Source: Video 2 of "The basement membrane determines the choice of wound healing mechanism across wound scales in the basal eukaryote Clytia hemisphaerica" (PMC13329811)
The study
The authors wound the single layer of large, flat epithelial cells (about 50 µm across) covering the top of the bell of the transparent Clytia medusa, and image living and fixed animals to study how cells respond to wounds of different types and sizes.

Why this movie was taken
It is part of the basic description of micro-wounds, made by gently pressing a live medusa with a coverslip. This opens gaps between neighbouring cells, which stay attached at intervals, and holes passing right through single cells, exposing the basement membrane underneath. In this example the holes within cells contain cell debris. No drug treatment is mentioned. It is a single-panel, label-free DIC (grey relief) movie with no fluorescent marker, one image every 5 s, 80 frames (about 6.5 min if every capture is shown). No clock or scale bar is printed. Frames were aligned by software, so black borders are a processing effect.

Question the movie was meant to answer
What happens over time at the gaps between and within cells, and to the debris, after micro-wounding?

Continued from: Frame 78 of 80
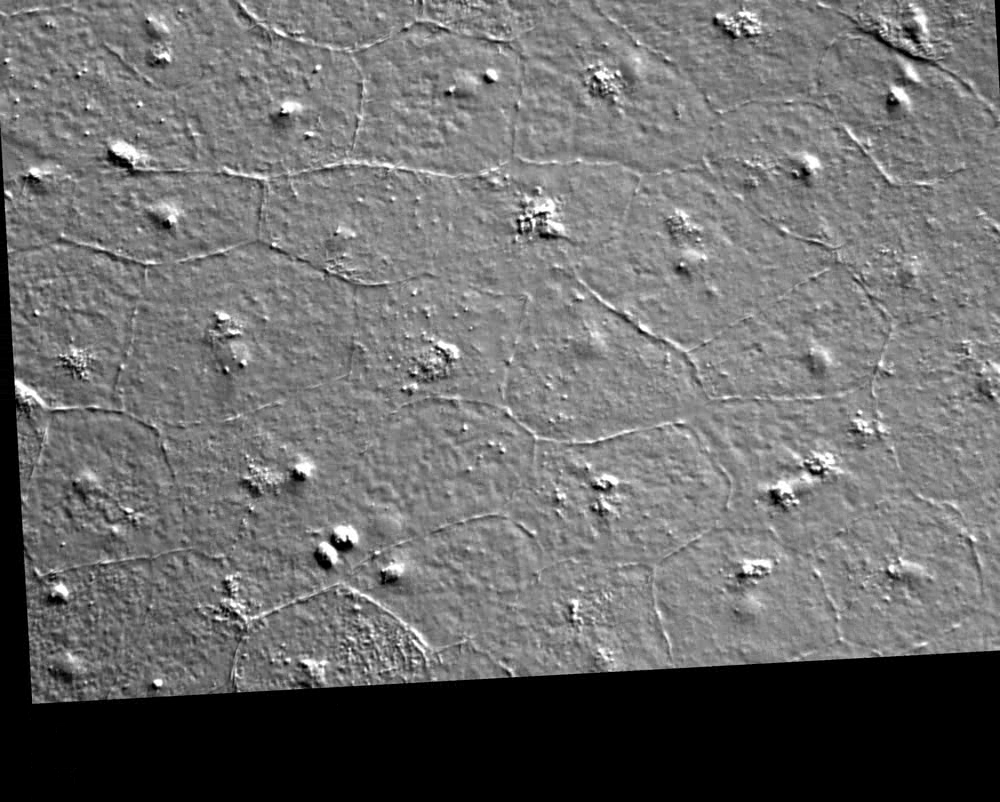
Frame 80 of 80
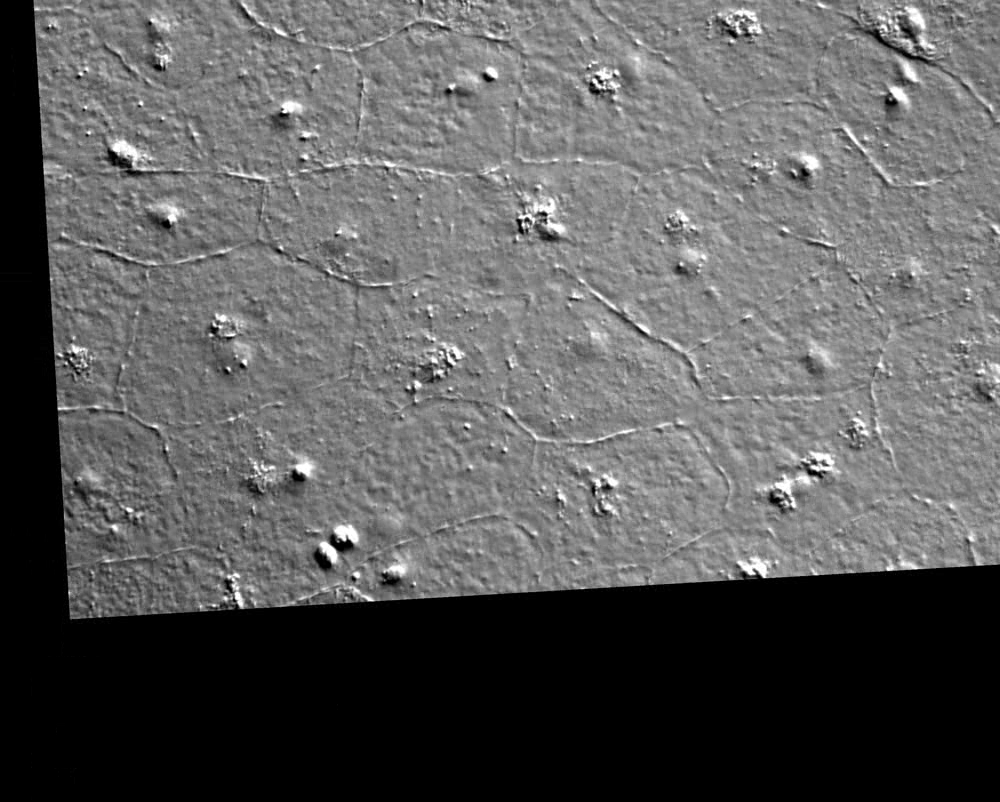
The pierced cells end the movie with their holes apparently closed and much of the debris still piled over them. The paired clumps of the former lobes are unchanged over these 10 s. Beside the adjoining border, a cluster that had split in two became a single rounded clump within about 5–10 s. Residual contraction of the healed cell surface could have regathered it, or a loose fragment may have moved off. Either way, the loosening I described is not a steady trend toward dispersal.

The borders still in view remain joined, with some stretches fainter as focus changes.

Within about 6.5 min, then, cells closed the gaps between them first, then most holes within them, sweeping debris inward with the margins, while the whole sheet shrank to roughly three-quarters of its starting area. One large piece of debris was seen to leave its wound from the outer face. Membrane fusion, clearance of the remaining debris and the fate of the possible wider wound remain unshown.

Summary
Exumbrella cells of Clytia form a flat sheet anchored to a basement membrane, and they repair small breaches mainly by spreading locally. At the start, chains of gaps part neighbouring cells and debris-strewn holes pierce many cells. By 50 s many small border gaps have closed, and by about 110 s nearly all have become beaded contacts. Thin margins advancing inside the old rims suggest lamellipodia, although actin is not seen. The sheet shrinks at the same time: the same patch of cells loses about 14% of its area by 110 s and about 27% by the end. This helps bring edges together, but is too little to close the gaps, and neighbours keep their places.

Holes within cells close later and asynchronously: the smallest lose their open centre by about 95–145 s, medium ones by about 195–235 s. Granules gather into rings, then clumps, as the margins converge. Beside the large particle, the rings tighten gradually and lose their last open centres at about 245–265 s, with streaks that may mean contraction has joined in. The broad central wound ends as a crowded rosette. From about 310 to 395 s most sites hold, with little remodelling, but one wound sheds a large piece of debris at about 350–360 s. Visible contacts survive repeated shifts without obvious reopening.

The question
After micro-wounding, cells reseal gaps with their neighbours within about two minutes, then close most holes within themselves over roughly one and a half to four and a half minutes. Advancing margins sweep debris inward and heap it over the closure sites. The movie answers clearly for gap closure (frames 1, 11 and 23) and for debris gathering (frames 23–48 and 57). For debris fate it answers partly. One large body, present in its wound from frame 1, separates from the heap and leaves (frames 70–73), so that debris lay on the outer face of the epithelium; companion movies of the same study are captioned as showing debris extrusion. Several other mounds lose about a third to a half of their relief after peaking, by flattening, loosening or partial loss, but debris is still present at frame 80. DIC cannot show membrane fusion or the force used, and clumps hide the closure points. Cropping leaves a possible wider wound and some lower cells unresolved.

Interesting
1. Streaks radiate from some clumps as the largest holes close, and several later shorten. Contraction may finish what crawling starts: in larger Clytia wounds a myosin II-dependent contraction follows the meeting of lamellipodia [PMC5735930]. I am fairly sure the streaks are real but unsure of their cause. Live F-actin and myosin imaging, with myosin inhibition or laser cuts at the rim, would test this.

2. The whole sheet shrinks by about 27%, half of that in the first 110 s. The untreated companion movie shrinks similarly (about 14% in 2 min) and the blebbistatin one by about 10%, but the one with high Latrunculin A by less than 1%. This suggests that actin is needed and myosin II only partly, but the starting times after wounding may differ, so passive recoil from the coverslip is not excluded. Confidence in the shrinkage is high, in its cause low. Tracking marks on the matrix and cells from the moment of release, with and without drug, would separate them.

3. One broad debris field around the large particle (frame 1) resolves into two rings flanking it, plus a third near the border (frame 41), which close as separate clumps (frame 63). Margins of the same cell may meet part-way and subdivide a hole, or there may have been separate holes initially. Confidence is low to moderate. A membrane label and cytoplasmic photobleaching across closure sites would distinguish these and test self-fusion.

4. Beaded new borders (frame 27) become thinner and smoother (frame 63). Overlapping edges may be flattening as junctions mature. Confidence is low because focus varies. Z-stacks with junction markers and electron microscopy at timed stages would test this.

